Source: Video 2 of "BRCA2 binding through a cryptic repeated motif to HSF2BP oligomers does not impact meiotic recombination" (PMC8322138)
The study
BRCA2 is needed for DNA repair by homologous recombination, and HSF2BP is one of its binding partners. The authors study how the two bind, and use mouse embryonic stem (ES) cells and mice with parts of Brca2 deleted to test what the binding does.

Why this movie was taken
It is one of three live recordings comparing HSF2BP in ES cells with full-length Brca2, with exon 12 deleted, or with exons 12–14 deleted. By file order this is the exon 12 deletion (Brca2∆12/∆12 Hsf2bpGFP/GFP); no label in the frames confirms it. Earlier work had mapped HSF2BP binding to a region encoded mostly by exons 12 and 13. HSF2BP is tagged with GFP at its own gene, so grey-level brightness reports HSF2BP-GFP. Single panel, nuclei imaged live at 37 °C with 488 nm HiLo illumination. The methods give 52 ms per frame, 100 nm pixels and 200 frames per cell; this file has 301 frames and may be rescaled, so its timing and scale are uncertain. No clock or scale bar.

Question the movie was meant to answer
How does HSF2BP-GFP move in the nucleus when Brca2 lacks exon 12?

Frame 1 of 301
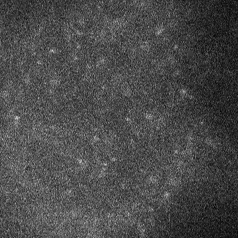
HSF2BP-GFP is spread through what are probably one or more ES cell nuclei, partly as a diffuse pool and partly as a sparse set of faint spots. HSF2BP is mainly known as a meiotic protein, but ES cells also make it, and here GFP on its own gene reports it at native levels. Its partner BRCA2 loads RAD51 onto single-stranded DNA during homologous recombination. In earlier ES cell work, BRCA2 moved as slow, multimeric particles that paused intermittently, so HSF2BP bound to BRCA2 should share that slow, halting motion, while free HSF2BP, being much smaller, should diffuse faster. Losing exon 12 removes part of the mapped binding region and leaves exon 13, so the test is whether the remainder still holds HSF2BP in slow particles.

Some spots are compact, as expected of complexes in focus and nearly still during the exposure, and probably carry several GFPs each. Others are smeared, through motion or lying out of focus. The haze fits HSF2BP moving too fast to resolve, plus out-of-focus protein and autofluorescence. It fades toward one side, either at a nuclear edge or where illumination falls off. HSF2BP therefore still forms some discrete particles, but one frame cannot show their mobility or whether they contain BRCA2.

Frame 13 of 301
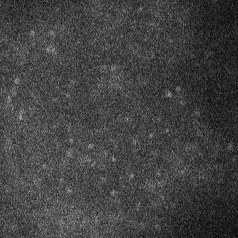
HSF2BP-GFP now separates into at least two kinds of behaviour: a few particles hold their place while most of the spot pattern is replaced. One spot in the interior stays at the same site throughout and is only faint at the end. Another, near the side away from the dim region, shifts slightly at the start and then stays put. At least two more keep their sites, one of them deeper in the interior, where it flickers but returns to the same point, as one held particle would.

Other spots appear in a single sampled frame or stretch into short smears, as expected of particles moving within an exposure or through the focal plane. At 52 ms per frame this spans about 0.6 s, far longer than a freely diffusing small protein would stay in one spot. The lingering particles are therefore probably bound or confined, perhaps through BRCA2 that still holds HSF2BP without exon 12, though self-associated HSF2BP, other nuclear attachments or GFP aggregates could do the same. The overall signal has already dropped by about a tenth, so GFP is bleaching from the start.

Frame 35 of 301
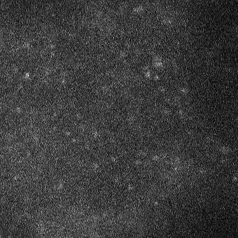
HSF2BP-GFP continues to form both lingering and fast-changing particles, and holding a site now looks temporary. The interior particle still visible in the last note brightens and holds its site through frame 27, then is gone. The one far from the dim region lasts through about frame 33 and then shifts or leaves. Counted from the first frame, these holds last nominally about 1.4 and 1.7 s, which favours reversible binding or confinement over free diffusion, although bleaching or loss of focus could also end them. The deeper interior particle is lit at one point in most frames and is still there at the end, so it is the steadiest so far, flickering without leaving.

Near the dim side, one compact spot at frame 28 gives way to a small cluster by frame 35, probably separate particles drifting into focus rather than new assembly. Such halting behaviour would suit HSF2BP still held by exon 12-deleted BRCA2, but the movie does not show the partner. The haze keeps dimming, by a further tenth, as expected of bleaching, while the number of detectable particles holds up.

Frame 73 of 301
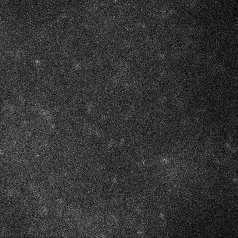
HSF2BP-GFP particles now show more clearly that slow, confined motion can give way to larger movement. The brightest particle away from the dim side wanders within a small area from frame 35 to 67, nominally about 1.7 s, then appears displaced by frame 73, if it is the same particle. A neighbouring particle drifts outward and reaches the edge of the field by about frame 71. Both fit HSF2BP in a slow complex that is transiently held.

The steadiest interior particle is finally lost after frame 59, a hold of nominally about 3 s from the first frame. The cluster near the dim side loosens into separate spots, but one of its particles can be followed to the end, creeping less than a micrometre in about 2 s if the pixel size is 100 nm. That supports separate particles meeting by chance over a stable assembly.

Detectable particles have fallen from about 28 to about 20 per frame while the haze keeps dimming; because fixed structures outside the nucleus stay sharp, bleaching is the likelier cause than a loss of focus. Deleting exon 12 evidently does not abolish slow HSF2BP particles, but these frames do not show whether BRCA2 holds them.

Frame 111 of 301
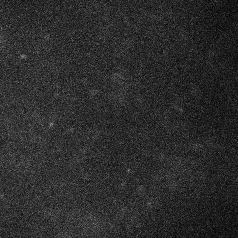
HSF2BP-GFP keeps both of its behaviours, and one particle now gives the clearest sign of stable holding. On the side away from the dim region, it appears at almost the same site in every frame sampled here, nominally over about 2 s, and it was already there at about frame 39, which makes the hold nearly 4 s. It fades at times but is bright at the end, so its flicker looks more like small focal movements than steady bleaching. Its slight drift would suit a complex anchored to slowly moving chromatin, though a GFP aggregate or successive particles at one site remain possible.

A weaker interior particle also stays within a small area, flickering and then shifting slightly. Most other particles turn over. Several compact interior ones at frame 105 are gone from their sites by frame 111, about 0.3 s later, while another near the bright side is only slightly displaced, if it is the same one. Mobile and held particles thus coexist. The haze loses about another 15% and detectable particles fall to between 10 and 20 per frame, a gradual decline that points to bleaching more than to changes of focus.

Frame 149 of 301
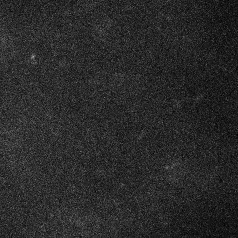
HSF2BP-GFP particles on the side away from the dim region separate into one that leaves at once and one that persists. Of the two brightest there at frame 111, one vanishes after frame 112. The long-held one only dims: it stays at its site through about frame 122, fades, recovers at the same point by frames 133–136 and is then lost. Its hold lasts nominally about 4 s before the fade and about 5 s if the recovery is the same complex. The return suggests dipping through focus more than bleaching, and the final loss could be release, an axial move or bleaching.

A compact particle near the same side, present from about frame 126, can be followed through almost every frame: it wanders about 2 µm at the nominal scale, dims near frame 143, then halts at one point from frame 145. This is the clearest case of a single particle moving slowly and then pausing, as BRCA2 complexes do in earlier ES cell work, though its content is unseen here.

Toward the dim side, a hazy patch stays in place. It stands out because the surrounding nuclear haze is bleaching faster, so it probably contains out-of-focus or autofluorescent material rather than a growing HSF2BP pool. Particles fall below ten in many frames.

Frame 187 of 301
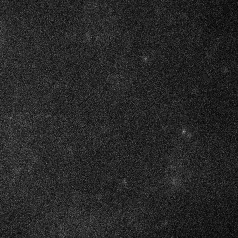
HSF2BP-GFP particles settle at new places in the field as others leave, so holding is not tied to one region. Near the dim side, a bright particle appears abruptly at frame 164 and stays within about a tenth of a micrometre through frame 187, nominally 1.2 s, with steady brightness. It probably arrived from another focal plane and was caught at once. A fainter companion appears beside it at about frame 180 and comes closer until the two are barely separable. It is probably a separate complex drifting nearby, since it first shows at a distance. A second interior particle settles at frame 170 and also holds to the end.

A weaker interior particle keeps almost the same site throughout, nominally about 2 s, flickering and then drifting slightly. It is the one that lingered there in earlier stretches, so it has lasted far longer than the others.

The bright particle from frame 149 remains near its halting point to about frame 157, then moves off and dims. That is a pause followed by renewed motion, as expected if holding is reversible. The hazy patch persists, with small spots changing over it. Slow HSF2BP behaviour therefore continues without exon 12, though the frames cannot show whether BRCA2 is its carrier.

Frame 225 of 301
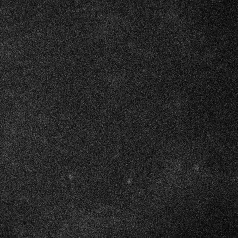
HSF2BP-GFP particles are still being held and lost independently, and one hold now ends in a way that looks like release. Near the dim side, the bright particle that arrived at frame 164 stays put through frame 194, nominally 1.6 s. At frame 195 its site is nearly empty and a dimmer spot lies slightly less than a micrometre away, then wanders over the next frames beside a second one. Release into slow motion explains this well, but the spot could be the former companion left behind after the bright one bleached or moved out of focus.

An interior particle that settled at frame 170 keeps its site to about frame 199 and flickers back there by frame 204, so its dimming was not immediate loss. The weaker particle deeper in the interior is found in most frames, creeping within a small area. It is one continuing particle rather than chance visits, and it has lasted through several earlier stretches without clear fading, unlike the haze. That would be unusual for a GFP complex under steady light, so it may be an autofluorescent granule or aggregate.

Other spots last one or two sampled frames, and two compact ones are newly visible at the end. The hazy patch stays in place at nearly constant brightness.

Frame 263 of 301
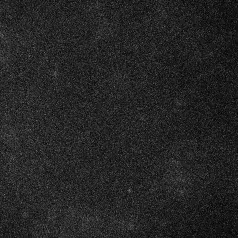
One long-lived particle dominates this late stretch, while HSF2BP-GFP spots elsewhere have become rare. The interior particle present at frame 225 is found in about nine of every ten frames to 263, dimming near frames 250 and 257 without being lost for more than a few frames. It creeps by nominally almost 1 µm in 2 s, as a complex carried by chromatin or moving in a confined space would. It is the same particle that lingered here in earlier stretches, and its brightness has hardly changed while the surrounding haze has halved. That steadiness weakens the case that it is a typical HSF2BP-GFP complex; an autofluorescent granule, an aggregate or a complex that exchanges its protein would fit better.

The other two compact spots from frame 225 are gone from their sites by frame 231, so rapid turnover continues. A spot appears abruptly at frame 257 at the lower edge of the nucleus, over a band of fixed signal, and is fainter at nearly the same site at 263. The hazy patch keeps its place and brightness. Particles are down to about five per frame, mainly from bleaching, so this stretch is weak evidence about how many HSF2BP complexes exist without exon 12.

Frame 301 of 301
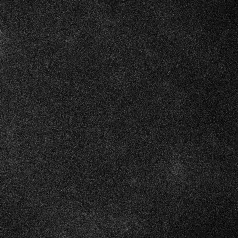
The last stretch still contains two slow particles, but almost no other HSF2BP-GFP spots. The one at the lower nuclear edge is found in most frames, so with frame 257 it lasts nominally about 2.3 s. It dims, recovers and creeps slightly before turning faint at the end. That recovery argues against simple bleaching and fits one confined particle dipping through focus. It lies over a band of fixed, slowly bleaching signal, so it may not be nuclear.

The interior particle from the last note dims at times but returns each time and is still present, faintly, at the end. It has been followed almost continuously since about frame 56, nominally over 12 s, creeping within about 2 µm. A spot near the bright side is clear only at frame 282, so turnover continues too. The hazy patch persists.

Overall, deleting exon 12 leaves some slow, halting HSF2BP particles but far fewer than normal. In the full-length Brca2 recording, the nucleus opens with about 90 detectable spots per frame against about 28 here, and many of its bright foci stay fixed. Exon 12 loss therefore probably weakens BRCA2's hold on HSF2BP strongly. The remaining slow particles could be residual binding, but also HSF2BP bound to itself or held elsewhere.

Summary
HSF2BP-GFP in this probable ES cell nucleus exists as an unresolved diffuse pool and a sparse set of particles that alternate between holding and moving. In other work, BRCA2 moves as slow, multimeric particles that pause (PMC8324294), and HSF2BP bound to it should share that motion. At the nominal 52 ms per frame, the recording lasts about 15.6 s. Early holds lasted about 1.4, 1.7 and 3 s from the first frame, while most spots changed within a few frames. One particle held its site from about frame 39 to 122. Another wandered from about frame 126, halted near frames 145–157 and moved off. A bright one held from frame 164 to 194 before a dimmer spot appeared beside its empty site. Detectable particles fell steadily from about 28 per frame to about 4, and mean signal fell by more than half. Fixed structures outside the nucleus stayed sharp, so bleaching, not focus drift, explains most of this decline.

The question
The movie answers best beside its companions. If this is the exon 12 deletion, slow HSF2BP particles survive but are fewer and less persistent. With full-length Brca2, about 90 spots per frame are detectable at the start, many of them fixed, against about 28 here. Among spots of matched contrast in the first 60 frames, 55% still have a spot at their site about 0.6 s later with full-length Brca2 (15% by chance), 25% here and 12% without exons 12–14 (3% by chance in each). The exon 12 deletion thus lies between the two, well below normal. This fits structures in which each BRCA2 binding segment has two repeats that bridge two HSF2BP dimers (PMC11297322), and an exon 12 peptide that binds HSF2BP (PMC8324294): losing exon 12 should leave one repeat and a weaker hold. Residual slow particles do not prove residual binding, because BRCA2 is unlabelled and purified HSF2BP fragments also associate with themselves (PMC7188823). One nucleus per genotype, unequal brightness and bleaching limit the comparison; diffusion coefficients and slow fractions from many cells would settle it.

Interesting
One interior particle can be followed almost continuously from about frame 56 to the end, creeping within about 2 µm, with no clear fading while the haze halved. It may be an autofluorescent granule, an aggregate or a complex that exchanges its protein. Confidence is high that it persists, low about its nature. Untagged cells and a second emission channel would test it.

The hazy patch near the dim side stays fixed and stands out as the nuclear haze bleaches. Thread-like and blob-like fixed structures also appear around nuclei in both companion recordings, so it is probably cytoplasmic autofluorescence, perhaps from mitochondria, and not an HSF2BP pool. Confidence is moderate. Untagged cells with an organelle dye would test it.

Held HSF2BP particles can resume moving: one paused and then wandered off, and another's site emptied as a dimmer spot appeared nearby. This favours reversible holding over permanent aggregates. Confidence is moderate for the first, low for the second. Two-colour tracking with labelled BRCA2 and chromatin, with and without DNA damage, would test what holds them.

